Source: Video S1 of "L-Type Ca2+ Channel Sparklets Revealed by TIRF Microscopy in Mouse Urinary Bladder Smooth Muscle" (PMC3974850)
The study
The authors image calcium at or near the cell membrane in intact smooth muscle strips cut from the urinary bladders of male C57BL/6 mice (6 to 10 weeks old), using an adapted TIRF microscopy method, and test how drugs and changes in calcium supply affect the signals.

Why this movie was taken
It is an example recording without added drug; the same preparation was also recorded with a drug for comparison. The strip, with its urothelium removed, is loaded with the calcium indicator Oregon Green BAPTA-1 AM (shown in grey, brighter when calcium rises). It lies serosal side down on the coverslip under a small weight, in oxygenated Krebs solution at 25°C. TIRF excites only a thin layer, up to about 100 nm, next to the glass. Single panel, 60x objective. Recordings in the study were 2000 images at 150 Hz (about 13.3 s); the file has 2000 frames but only about 500 distinct ones, so the real time per frame is unsure. No clock. Scale bar 10 µm.

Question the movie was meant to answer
Does calcium fluorescence in the unstimulated muscle strip change during the recording, and if so where, over what area and for how long?

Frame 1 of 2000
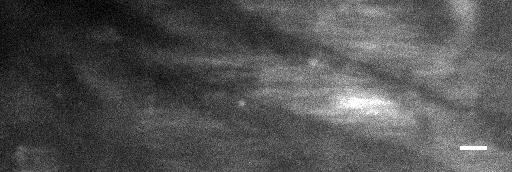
This is the detrusor, the bladder wall muscle, built from bundles of long, spindle-shaped smooth muscle cells that relax to store urine and contract to expel it. Calcium drives that contraction: through calmodulin it activates myosin light chain kinase. In work on this muscle, calcium enters through voltage-gated L-type channels during spontaneous action potentials and through P2X1 receptors when nerves release ATP. Ryanodine receptors release it from the sarcoplasmic reticulum, and local rises near the membrane can open BK potassium channels that restrain excitability. The experiment asks whether undrugged muscle produces calcium signals near its membrane, and whether they stay local or fill a cell.

The cells lie roughly parallel, their long axes marked by faint Oregon Green streaks, with darker gaps that are probably spaces between bundles or membrane out of reach of the thin excited layer. Most of the muscle is dim and even, as expected at resting calcium. One elongated patch, roughly 20 µm long and aligned with the fibres, is much brighter, probably part of a single cell. It may be a calcium rise already under way, but heavier dye loading or closer contact with the glass would look the same; only change over time can separate these.

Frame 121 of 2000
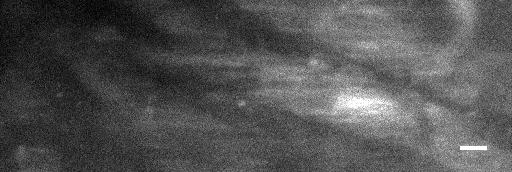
The muscle is already producing small, local calcium rises near its membrane. Early on, around frames 33 to 37, two sites brighten together by about 10%, one at the lower corner of the patch's blunt end and one on its upper flank, and both fade within about 0.3 s. At the close, a strip of muscle beyond the patch's tapering end, beside the dark gap, brightens by 13% over a region about 6 µm across. It was at baseline 0.05 s earlier, so calcium has risen there within a few hundredths of a second and has not yet had time to fall.

A rise this fast and this confined fits calcium entering through a cluster of L-type channels, or a ryanodine receptor spark just under the membrane; the movie alone cannot separate them. The rest of that cell does not fill.

The bright patch keeps its place and strength over this 0.8 s, so it is unlikely to be a single event. Uneven dye loading, close contact with the glass or sustained high calcium remain possible. The small bright spots also persist unchanged, so they are probably dye-filled compartments or debris.

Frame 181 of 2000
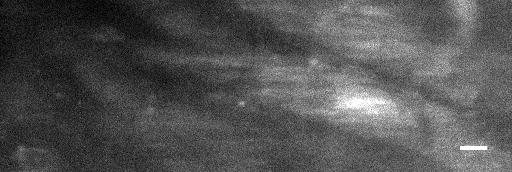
The calcium rise beyond the patch's tapering end completes its course. Its fluorescence peaks near frames 121 to 125, loses about a third over the next 0.1 s and then declines more slowly, still a few per cent above baseline at the close. A fast rise and slower fall in one place is what a brief entry or release event should give: the channels open and shut, then diffusion, buffering and pumps clear the calcium. The signal weakly involves muscle further down the same strip around frame 141, but it does not run along the whole cell.

A second site fires at about frame 129, in the muscle beyond the patch's blunt end and roughly 25 µm from that strip's side of the patch or more. It brightens by 11% over some 50 µm² and is gone within about 0.3 s. The two sites are separate and the muscle between them, including the patch, does not change, so these look like independent local events rather than activity passing between cells.

The tissue holds its position to within a few hundredths of a micrometre, so movement against the glass is an unlikely cause.

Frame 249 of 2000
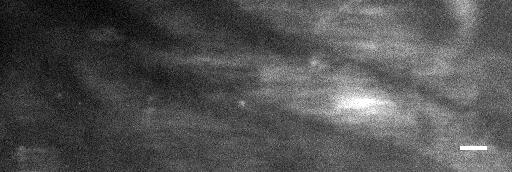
One clear local calcium signal appears in an otherwise quiet interval. Near frame 233, a site in the thin fibre that runs on from the blunt end of the patch, roughly 55 µm away, brightens by about 12% over some 36 µm² and fades within about 0.15 to 0.2 s. The fibre on either side does not fill, so calcium stays where it entered or was released. The earlier signal beyond the patch's tapering end has by now returned close to baseline.

The active site has moved to a different part of the muscle, which suggests that many membrane sites can fire and that each does so only occasionally. Spontaneous opening of L-type channels would look like this, as would ryanodine receptor sparks.

The bright patch stays steady while these sites come and go. So constant a signal makes brief release or entry still less likely as its cause, and uneven dye loading or close contact with the glass seems more probable, though sustained high calcium in one region is not excluded.

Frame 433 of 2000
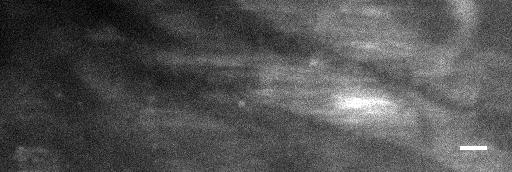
Several membrane sites raise calcium during this interval of about 1.2 s, and one of them is a repeat. The site beyond the patch's tapering end, beside the dark gap, fires again near frame 257, about 0.9 s after its first event, with an 11% rise over roughly the same area. A return to the same place is what a fixed cluster of channels or a fixed release site would give, and makes a chance flicker very unlikely.

The patch's upper flank is slower. It brightens at about frame 253, stays raised, peaks at 12% near frame 321 over up to 70 µm², and has largely subsided by the close. Its half-height duration of nearly 0.5 s suggests repeated openings at one site, or several neighbouring sites, rather than a single brief event. At frame 421 a compact site about 20 µm beyond the patch's blunt end rises by 14% and is gone within about 0.15 to 0.2 s.

No fibre fills, no wave travels, and the fibres do not shorten, which fits signals too small and local to drive contraction. The patch's core stays steady.

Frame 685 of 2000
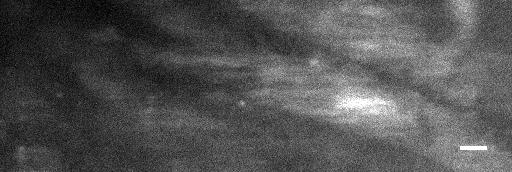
Calcium signals keep appearing at scattered membrane sites, about ten in 1.7 s, while no cell fills. The strongest are in the thin fibre that runs on from the patch's blunt end. One place about 60 µm from the patch brightens by 14 to 15% near frame 437 and again close by near frame 477, some 0.27 s later. Another, roughly 20 µm nearer, rises by 15% at frame 581 over about 24 µm² and falls within 0.1 s. The patch's lower flank fires more weakly, near frames 437 and 653, at the same spot each time.

The events at frame 437 are simultaneous but far apart, and the muscle between them does not change. Repeats at the same places suggest fixed groups of channels or release sites that act largely alone.

In other work on detrusor, L-type channels carry the upstroke of the action potential, whereas ryanodine receptor sparks activate BK channels that oppose excitation (PMC13134435). Entry and release would therefore have opposite effects on the cell, but fluorescence alone does not say which one is seen here. With no whole-cell rise, none of these signals has visibly led to an action potential.

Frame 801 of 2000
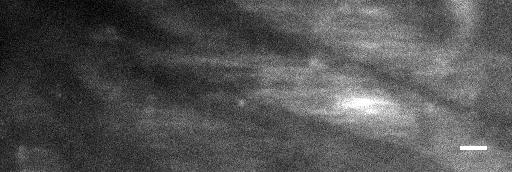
Local calcium activity gathers in the muscle beyond the patch's blunt end. After smaller rises near frames 705 and 713, a compact site there brightens by 16% at frame 729, over less than 20 µm², and is back down within about 0.1 s. From about frame 745 to 785 neighbouring muscle closer to the patch stays 10 to 11% brighter for a few tenths of a second, over an area that widens to about 80 µm². Brief, compact signals followed by a longer, broader one suggest several sites in the same region opening in overlapping succession, with calcium spreading a few micrometres before it is cleared.

In the last 0.03 s, the site beyond the patch's other, tapering end, beside the dark gap, begins to rise again. This is the place that fired near frames 121 and 257, so a third local event is a better explanation than tissue movement; the strip holds still and the patch's core stays steady. This rise is weaker, about 5% so far.

No whole cell has filled up to this point, and the fibres across the gap do not respond.

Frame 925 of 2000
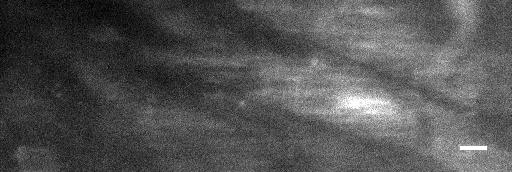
A whole muscle cell now fills with calcium. A dim, oblique, spindle-shaped strip beside the patch, on the side away from the dark gap, brightens along at least 90 µm of its length between about frames 803 and 817, then fades to baseline by about frame 900. It gains about 7% on average and up to 14% locally. It is probably one cell, or a closely coupled pair, and it runs out of the field.

Most of its length rises within about 0.03 s, and the end leaving the field within 0.1 s. That is too fast for a typical calcium wave, so an action potential probably opened L-type channels along the whole membrane. The fall takes longer, half gone by about 0.35 s after onset, as pumps and buffers clear the load; the thin end clears first. The neighbouring fibres do not follow, and no shortening shows, so any coupling did not recruit them here.

Meanwhile the small site beyond the patch's tapering end peaks near frame 805, at about 7%, and fades within 0.15 s. New compact signals of 11 to 15% appear near that end around frame 860.

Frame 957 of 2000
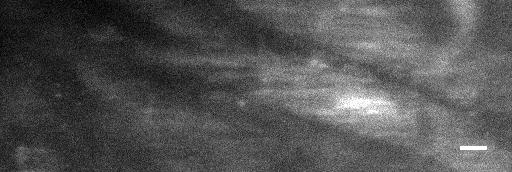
With the whole-cell signal over, the muscle returns to local events. Near frame 929 a site beyond the patch's blunt end brightens by 13% over nearly 60 µm² and fades within about 0.1 to 0.2 s. At frame 953 a compact site below the patch's lower flank rises by 13% over about 26 µm², within 0.03 to 0.05 s, and is already falling at the close. A weaker rise of about 10% then appears next to the blunt end.

These sites differ in timing as well as place, and each stays within several micrometres, so they look like separate groups of channels opening or releasing calcium rather than one signal travelling. The muscle beyond the blunt end as a whole is now also a few per cent brighter than at the start of the recording, so frequent local events may be raising its background calcium.

The cell that filled in the last interval shows no second transient, and the fibres across the dark gap do not respond. The tissue does not shift, so altered contact with the glass is an unlikely explanation for these sites.

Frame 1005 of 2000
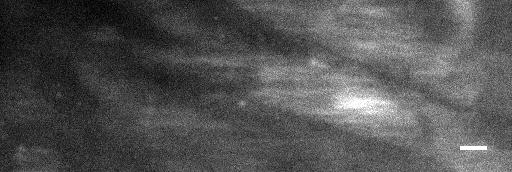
Calcium stays raised over a broad stretch of muscle beyond the patch's blunt end, with brighter points switching within it. One point close to the persistent spot at the gap's edge rises by about 14% near frame 969, and another a few micrometres to its other side by about 12% near frame 985, lasting longer. Between them the elevated region covers 100 µm² or more. At the close a third site, about 20 µm from the blunt end, brightens by 12% over some 40 µm².

Channels opening in turn along the same stretch of membrane, with calcium spreading and overlapping between them, could sustain such a region, as could release from stores feeding several sites. The muscle beside the persistent spot changes far more than the spot's own place in the tissue, so the spot still behaves like a fixed dye-filled structure, with real calcium signals next to it.

The region stops short of filling a cell end to end, and the fibres across the dark gap stay unchanged. The patch's core is steady too.

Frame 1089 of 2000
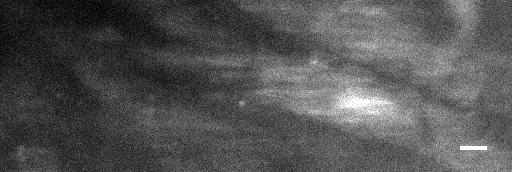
The raised calcium beyond the patch's blunt end strengthens and acquires a dominant site. Close to the blunt end's lower corner, fluorescence climbs from about 6% to 14% above baseline around frames 1037 to 1049 and then remains 10% or more up for most of the interval. The surrounding muscle rises with it, to about 6%. Calcium must keep arriving there for several tenths of a second, by repeated openings of clustered channels or repeated release, to outlast clearance by pumps and diffusion.

A separate, brief event occurs just below the patch's lower flank. It starts near frame 1057, peaks at about 12% at frame 1065 over some 32 µm², and falls to less than half by frame 1090. This is the same place that brightened near frames 437 and 653, so it is a recurring site rather than flicker. Its rise within about 0.05 s and slower fall fit a short opening or release followed by clearance.

No cell fills from end to end and the fibres across the gap do not respond.

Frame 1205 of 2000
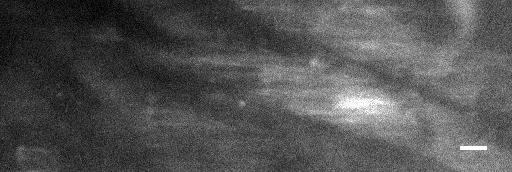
The sustained signal beyond the patch's blunt end reaches its height and begins to subside. The site at the blunt end's lower corner peaks near frame 1101 at about 16%, when the bright area around it covers about 100 µm², while the surrounding muscle reaches about 7%. A companion site further along rises by 16% at frame 1113 and falls within about 0.1 s. The dominant site drops to about 8% and climbs back to nearly 16% at its brightest point near frame 1189, so it does not simply decay: new openings or releases seem to top it up.

Short signals also appear elsewhere. The thin fibre about 40 µm from the blunt end brightens by 12% near frame 1109, and the lower-flank site fires weakly again near frame 1121, less than 0.4 s after its last event. Recurrence at that place supports a fixed site.

The raised region is broad but still ends short of filling a fibre, and no wave leaves it. With the fibres holding position and the neighbours across the gap unchanged, nothing suggests contraction.

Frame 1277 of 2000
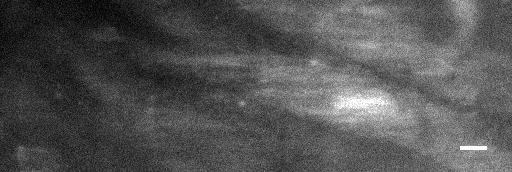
The long calcium rise beyond the patch's blunt end declines, and compact events take over elsewhere. Its main site is still 12% up near frame 1225 at its brightest point, then falls to less than half of that by frame 1240, and the surrounding muscle also drops. The patch's lower-flank site fires once more near frame 1221, at about 11%, so several neighbouring sites below the patch are active at the same time. They form a line along the cell's lower edge, which suggests that they may share one membrane.

Toward the close, the thin fibre beyond the blunt end brightens by 16% near frame 1265, about 50 µm from the patch. At frame 1273 a sharply confined site at the upper side of the patch's tapering end rises by 15% over about 22 µm², within about 0.03 s. It is one of the briefest and most compact signals so far, as expected if calcium enters or is released at one small site.

No cell fills and the fibres across the gap do not respond.

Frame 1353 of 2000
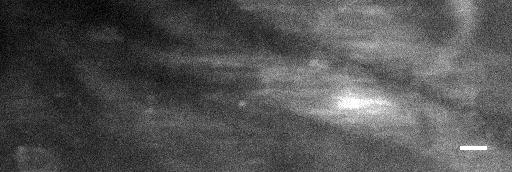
The site at the patch's tapering end finishes its brief rise, falling to less than half by about frame 1290. At the same time the thin fibre about 40 µm beyond the blunt end brightens by 13% near frame 1285 and stays raised for about 0.3 s. Calcium therefore rises at two places roughly 60 µm apart, with little change between them, so they are probably independent.

From about frame 1320 the muscle next to the patch's blunt end becomes active again. Two bands, one toward the gap and one along the lower edge, rise by about 10 and 12% by frame 1345, together covering some hundreds of square micrometres. This is broader than the compact events and slower, which fits several sites opening in succession, perhaps in adjoining cells. A rise beside the blunt end also explains why the patch looks weighted toward that end at the close; no loss of calcium at its other end is needed.

No whole cell fills end to end. The core itself is displayed close to white, so small changes within it cannot be judged.

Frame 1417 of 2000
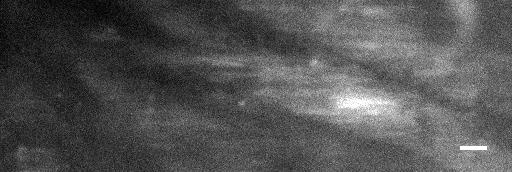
Calcium rises in the thin fibre beyond the patch's blunt end and stays up. A site about 40 µm away climbs to about 15% by frame 1381, holds near 10%, and climbs again at the close, when the bright region covers about 100 µm² along the fibre. It has lasted about 0.3 s so far, longer than the compact signals, and the second climb before the first has cleared suggests repeated entry or release rather than one event decaying slowly.

The lower corner of the blunt end, the dominant site of the earlier long rise, also fires again: it brightens by 13% near frame 1385 over about 48 µm² and falls within a few tenths of a second. Its fading evens out the patch's appearance, so the lopsided look of the last interval is best explained by calcium beside the patch. A weaker rise begins at the tapering end near frame 1413.

No wave joins these sites, and the fibres across the dark gap do not follow.

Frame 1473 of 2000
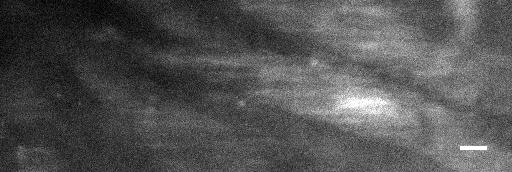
The rise in the thin fibre dies away. From about 14% at the start it falls to half within about 0.1 s and is near baseline by frame 1460, as expected once entry or release stops and pumps, buffers and diffusion take over. It leaves no signal travelling further along the fibre.

Two further sites act briefly. The muscle near the patch's blunt end brightens by about 11% near frame 1433, and a site at the tapering end, close to the one that fired near frame 1273, rises by 11% at frame 1441 over about 29 µm² and fades in little more than 0.1 s. At the close, the thin fibre brightens by about 10% further along, some 60 µm from the patch, where events also occurred near frames 437 and 477. Several regions thus fire repeatedly, although I cannot tell whether exactly the same channels are involved.

The patch's core is displayed close to white, so a modest calcium rise inside it could be hidden; its flanks and the dimmer fibres are better places to see these signals.

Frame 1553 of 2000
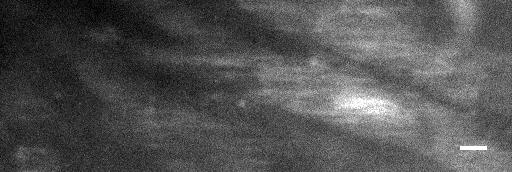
Local calcium activity falls to its lowest level since the whole-cell transient. Only one modest signal stands out: the thin fibre beyond the patch's blunt end brightens by about 9% near frame 1497, over some 45 µm², and fades within about 0.15 to 0.2 s. The muscle next to the blunt end, which had been raised for much of the middle of the recording, is now back near its baseline, so whatever kept supplying calcium there has stopped or slowed.

Such a lull among scattered sites is expected if each opens irregularly and mostly independently. It need not mean that the cells have changed state.

The bright patch behaves differently: it keeps the same strength through the active and the quiet periods alike, about 10 s so far at 150 Hz. That independence makes dye loading or close contact with the glass more likely than calcium as its main cause. The spot at the gap's edge likewise persists as a fixed dye-filled structure. No cell fills and nothing crosses the gap.

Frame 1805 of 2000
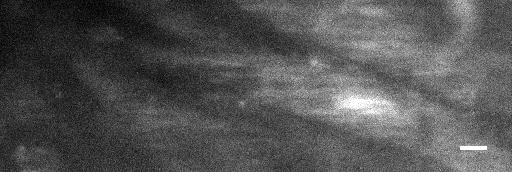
Calcium activity returns in force over this interval of about 1.7 s, with about a dozen local signals. Compact ones of 15 to 17% appear below the patch's tapering end at frame 1597, in the thin fibre about 40 µm beyond the blunt end at frame 1621, and beyond the tapering end at frame 1637. Each covers about 25 to 40 µm² and lasts 0.1 to 0.15 s. The thin-fibre site fires again near frame 1697, at 13%.

A different kind of signal then appears in a dim, oblique strip far from the patch. About 22 µm of it brightens together from about frame 1677, reaches 11% on average and up to 19% locally near frame 1717, and fades by about frame 1750. It lies along the same line as the upper end of the cell that filled near frame 817, so it may be part of that cell. Yet the rise is slower and the rest of the cell stays dark, which suggests sustained local release or entry rather than another action potential.

No neighbour responds, and the patch's core stays steady.

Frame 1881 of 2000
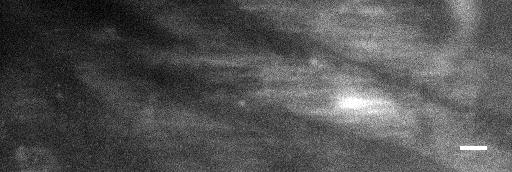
The muscle quietens again, with one clear local calcium signal. Near frame 1817 a site just beyond the patch's tapering end brightens by 10% over about 22 µm² and fades within about 0.3 s. It lies within a few micrometres of the strong event at frame 1637, about 1.2 s earlier, so the same group of channels or release sites may have acted twice, this time more weakly and for longer. A fainter rise, about 7%, appears below the patch's lower flank near frame 1837, where an event occurred near frame 953.

The patch's own gradient, strongest at the blunt end and weaker toward the gap, could in principle come from steady entry through open L-type channels. A companion recording of the same field with an L-type channel antagonist argues against this: the patch is still there in the same place. Dye loading or close contact with the glass therefore explains it better.

No cell fills, and the fibres across the gap stay unchanged.

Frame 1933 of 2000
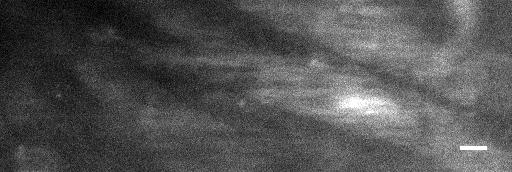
Three small calcium signals appear at widely separated sites. Near frame 1897 two rise together by about 11%: one in the muscle below the patch's tapering end, over about 22 µm² and lasting about 0.2 s, and one in the thin fibre about 45 µm beyond the blunt end, smaller and gone within about 0.1 s. They are more than 70 µm apart with nothing rising between them, so their timing is probably coincidence rather than a signal passed along. At the close, a third site about 25 µm beyond the blunt end is rising and reaches about 10%.

All three are faster and smaller than the sustained rises seen in the middle of the recording, so calcium is being cleared before much of it accumulates.

The patch's lower streak varies slightly, but no more than its edges have throughout, and the near-white core could hide modest changes. No cell fills and the fibres across the dark gap do not respond.

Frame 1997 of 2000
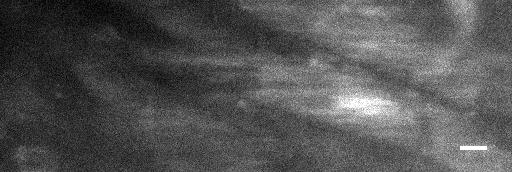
The muscle ends with the same scattered activity. The site beyond the patch's blunt end peaks near frame 1937 at about 11% and falls to half within about 0.1 s. Near frame 1977 a site beyond the tapering end brightens by about 10% over some 32 µm² and fades by the close. No cell fills, no wave runs along a fibre, and the fibres across the gap do not respond in this last 0.4 s.

Across the recording, some sixty local rises of 10% or more came and went, several at places that fired more than once; one muscle cell filled end to end, near frames 803 to 900; and a stretch of muscle beyond the patch's blunt end stayed raised for about 2 s around frame 1100. The unstimulated strip is therefore active at its membrane, though mostly without whole-cell signals or visible shortening.

The bright patch did not share in this activity and probably reflects dye loading or contact with the glass. Fluorescence alone cannot say whether a given event is entry or release; comparison with L-type block and with emptied stores would.

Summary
Detrusor cells contract when calcium activates myosin through calmodulin and myosin light chain kinase. In other work, L-type channels carry the upstroke of the detrusor action potential, while ryanodine receptor sparks activate BK channels that oppose excitation (PMC13134435). Here the undrugged muscle was active throughout its 13.3 s. About sixty local rises of 10% or more appeared near the membrane, at sites on the patch's flanks, beyond both its ends and in a thin fibre further away. Several places fired more than once, such as one beside the dark gap near frames 121, 257 and 805, and one below the patch near frames 437, 653, 1065 and 1221.

Near frames 803 to 900 one dim, oblique cell filled along at least 90 µm, almost at once, probably in an action potential. Its neighbours did not follow and no shortening showed. Muscle beyond the patch's blunt end also stayed raised, by up to 7%, for about 2 s around frame 1100.

The bright patch, about 20 µm long, did not share in this. It is probably heavier dye loading or closer contact with the glass, although its near-white core could hide modest changes.

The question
Yes, calcium fluorescence changes during the recording. Most changes are local: typically 10 to 17%, about 20 to 60 µm² at half height (roughly 5 to 8 µm across), and about 0.1 to 0.3 s long, at sites that light up separately. Clear examples are frames 121, 421, 729, 1273 and 1637. Longer and broader rises occur beyond the patch's blunt end (frames 1040 to 1240 at its strongest site), in the thin fibre (frames 1370 to 1440) and along 22 µm of a dim strip (frames 1677 to 1750). One signal is cell-wide: it rises in about 0.1 s, averages 7%, and is gone about 0.6 s after onset.

The movie does not show the source of each event. In a companion recording of the same field with an L-type channel antagonist, the same measurement finds no local rise of 10% or more, while the patch remains. That supports calcium entry through L-type channels (sparklets) as the origin of most local events, but one pair of recordings cannot exclude a change with time. The rise is small against the noise, so weaker or briefer events were probably missed.

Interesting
1. Some sites fire repeatedly with quiet intervals between (frames 121, 257 and 805 beside the gap). In vascular muscle, L-type channels cluster and open cooperatively to give sparklets, which last longer than ryanodine receptor sparks (PMC9705771). The same arrangement may exist here; I am fairly confident that the sites are fixed, less so of the channel. Cav1.2 staining of the imaged strip, and ryanodine to remove sparks, would test it.

2. One cell filled completely while its neighbours stayed unchanged (frame 817). Detrusor cells are thought to be electrically coupled, so the coupling may have been too weak here to recruit them, or the neighbours' membrane may have lain outside the excited layer. I cannot tell which. Imaging with a deeper excitation, with and without a gap junction blocker, would help.

3. Muscle beyond the patch's blunt end stayed raised for about 2 s, with brighter points switching inside it (frames 969 to 1225). Overlapping L-type openings could add up to this, or calcium stores could amplify the entry. My confidence is low. Emptying the stores should shorten the rise if release contributes, and leave it unchanged if entry alone sustains it.

